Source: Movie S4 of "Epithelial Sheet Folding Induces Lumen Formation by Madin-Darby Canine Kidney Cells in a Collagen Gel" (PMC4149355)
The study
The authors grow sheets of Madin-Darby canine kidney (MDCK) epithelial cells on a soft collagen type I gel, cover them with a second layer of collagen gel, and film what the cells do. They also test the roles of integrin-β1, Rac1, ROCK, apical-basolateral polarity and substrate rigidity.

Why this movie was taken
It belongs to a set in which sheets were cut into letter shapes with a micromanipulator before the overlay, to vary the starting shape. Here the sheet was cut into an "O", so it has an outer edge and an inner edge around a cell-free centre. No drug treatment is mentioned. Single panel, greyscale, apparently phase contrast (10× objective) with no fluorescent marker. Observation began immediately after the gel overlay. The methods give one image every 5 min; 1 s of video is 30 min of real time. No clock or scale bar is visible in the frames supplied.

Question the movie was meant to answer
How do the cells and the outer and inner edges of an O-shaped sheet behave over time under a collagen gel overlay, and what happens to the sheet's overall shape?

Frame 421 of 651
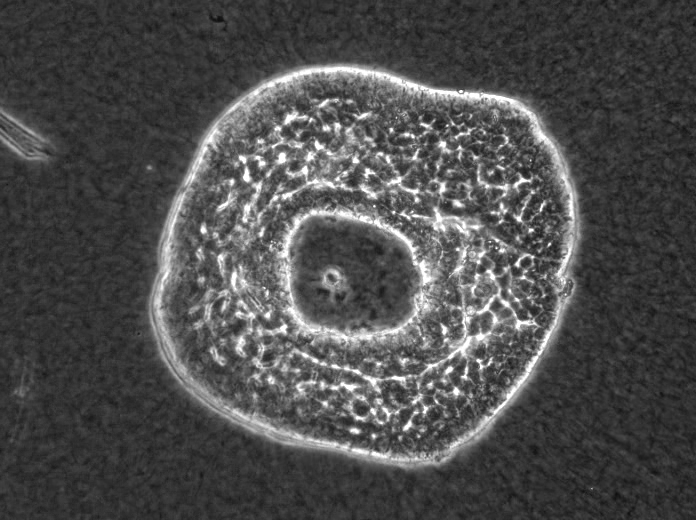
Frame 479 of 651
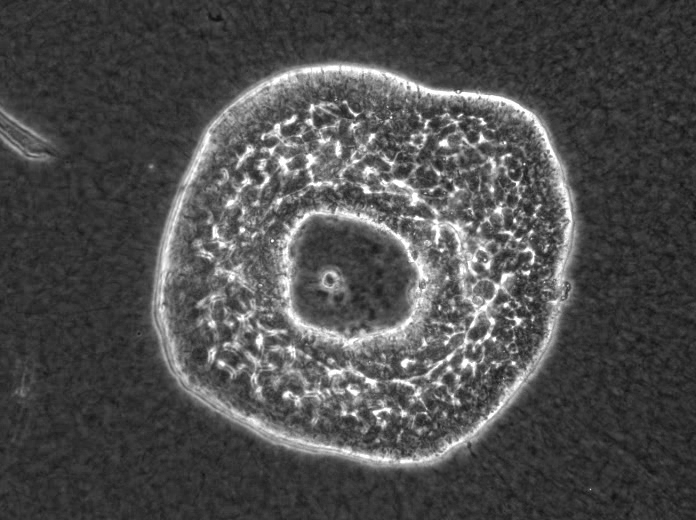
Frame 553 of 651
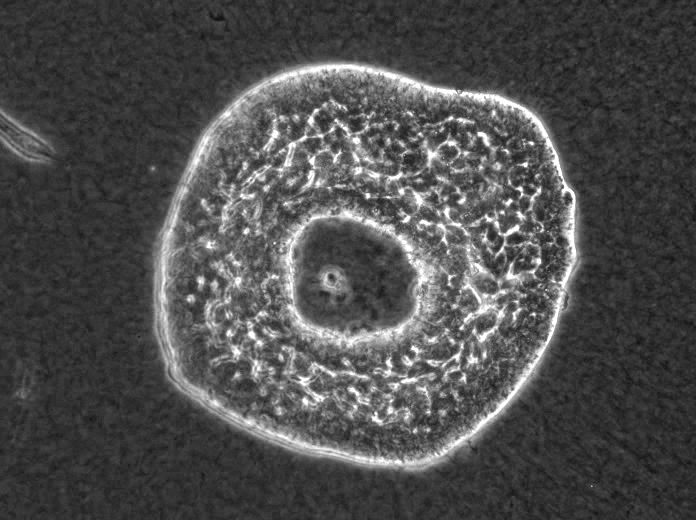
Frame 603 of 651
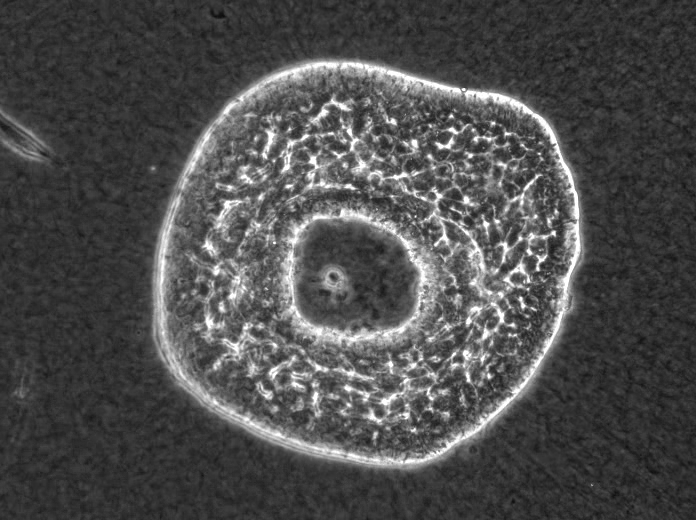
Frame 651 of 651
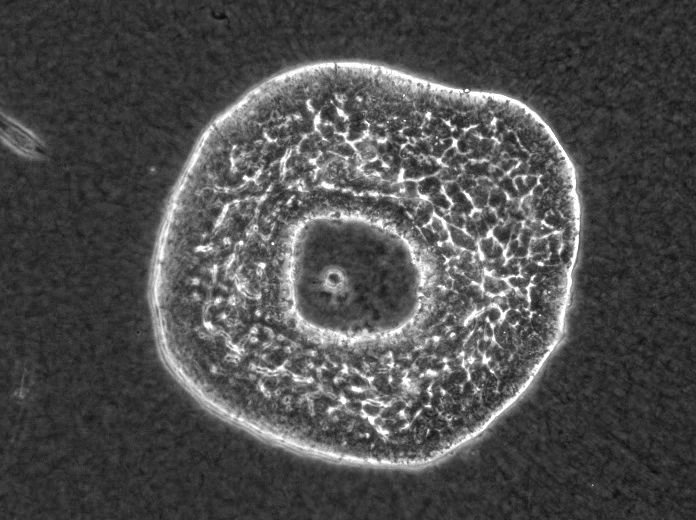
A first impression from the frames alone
Inward drift of the outer margin reverses on the right shortly after the last patch there closes. Seen: the right margin draws in until about frames 502-521, then moves slightly outward and rounds by frame 603. A small speck riding on the upper margin, which had slid leftward along the rim, also slides partly back toward the right after about frame 521. The front's disappearance on the right is near frame 501. Inference: joining of the folds may end a pulling phase and let stretched tissue or gel recoil; fluid entering a new cavity or cell growth could also expand the margin. The timing match is one case and the displacement is small.

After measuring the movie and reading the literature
Collagen gel partly moves back after folding
In one film of a ring of kidney cells folding inside collagen, the gel on four of seven sides measured moved back outward by 2-3 pixels after being dragged inward, on the right soon after the last gap closed, but the three sides around the left, where the gap closed earlier, did not rebound, so closure is not shown to be the cause.

What failed first. If each part of the gel springs back when its own gap closes, the left side should rebound early. It does not: 3 of 3 regions there returned only 0.3-0.6 px. No non-closing control was measured, and closure times were judged by eye. The cause is therefore untested.

What is seen. As the O-shaped MDCK sheet folds, it hauls collagen inward. On the right this lasts longest: the margin draws in about 27 px and the gel beyond it about 14 px. The last unfolded patch lies there, visible at frame 361 and hard to see by 491-501. The published 12 h panel shows it still open.

The reversal is real. The right margin turns at frames 495-511 and the right gel at about 533. Gel then returned 2.0-2.9 px in 4 of 7 regions: right, upper right, lower right and top. Left gel moved less than 1 px in x, so this is stretching, not drift, and an injected shift was recovered. The rim speck came back about 10 of 23 px. The sharp jump at 0-30 degrees is largely a local cell-like protrusion and should not be read as recoil.

What may explain it. Loss of traction as the last folds meet is my leading account, at about 40%. On the right the timing fits, and left margins and left gel slow near frames 300-340, about when patches there fade. In E, 3 of 3 gel sites left of the spine reverse soon after the front arrives. In L, 4 of 7 edges recover 2.2-2.9 px. The isolated colony ends too soon to tell.

What speaks against it. Top gel turned at about 405, before the right patch had gone. Gel below the sheet still moved slightly inward at 2 points. The central hole grew after frame 547, not what relaxing gel at the inner edge would give. E gel overshoots its start toward a neighbouring sheet, and two E edges peak away from closure; in L one gel site never reversed and another peaked before closure. All 12 margin sectors of the O also ended wider than at 501, even over still gel, which meets part of the first reader's refuting test and suggests swelling or growth.

The paper reports inward bead movement to 12 h and retained shape; I found no return in the passages and figures read. Vedula 2015 shows imposed relaxation on loss of tension. Seven searches found no spontaneous case, which is limited evidence. This is a small, real reversal with an open cause.

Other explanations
1. Lumen swelling or tissue growth pushes the margin out (about 25% as main cause; probable second component). For: left and lower-left margins crept out over nearly static gel (L -11.4 at 565 to -6.2 at 645; LL -12.4 to -4.8); all 12 sectors have larger radius at 645 than at 501. Against: gel well outside the sheet moved as a body on the right; the hole did not shrink after 547. Volume unmeasured.
2. Off-field cells pull the gel (about 15%). For: rebound does not decay with distance; in E the left gel overshot its start, to -7.4 px, toward a neighbouring sheet. Against: the earlier inward pull was equally flat, -5.4 to -5.6 px, so flatness does not decide; the top gel also reversed upward.
3. Gradual fall in contractility, gel softening or degradation unrelated to closure (about 15%). For: top turned early and turns were not tied strictly to closure. Not excluded.
4. Local cell protrusion (about 5% as whole cause): explains the new corner and much of the 0-30 deg jump, not the gel motion or the 30-60 deg return.
5. Stage drift or focus change: rejected by near-static left gel and steady contrast.

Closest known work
PMC4149355 (source; opened): same system, inward gel drag during folding; no return described in the passages and figures read. 
PMC4309897 (Vedula 2015; opened, passages only): nearest other paper opened. Partly closed epithelial gaps relax after laser ablation or blebbistatin. Same: tissue edge relaxes when tension is lost. Different: imposed, flat sheet, non-adhesive gap. 
What is left as new: an unprovoked partial return of dragged collagen late in folding, on 4 of 7 sides of one sheet. 
PMC6554357 (search opening only): neural folds recoil on ablation of the closure point. PMC4799373 (search opening only): whole-tissue contraction during gap repair by fibroblasts.

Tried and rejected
First gel-flow script crashed and is not used. Stage drift: left gel near static. Focus or brightness: steady. Spatial decay as a test of outside pull: uninformative. First speck tracker jumped between matches; replaced. Kymographs of O too textured for objective closure times. E: 'bottom' edge trace lost after 219, and the 'spine mid' trace has abrupt 18 and 11 px steps that suggest threshold switching, so neither is relied on; 'spine hi' (34.3 -> 19.1 px) and 'spine low' (10.7 -> 6.0) are. L 'right end' trace too noisy, L 'right' never moved inward. S1: x-components of gel returned 0.4-0.9 px and area 0.5% from its minimum, with a large frame jump at 239: not counted. TGF-beta and V movies opened, not measured.

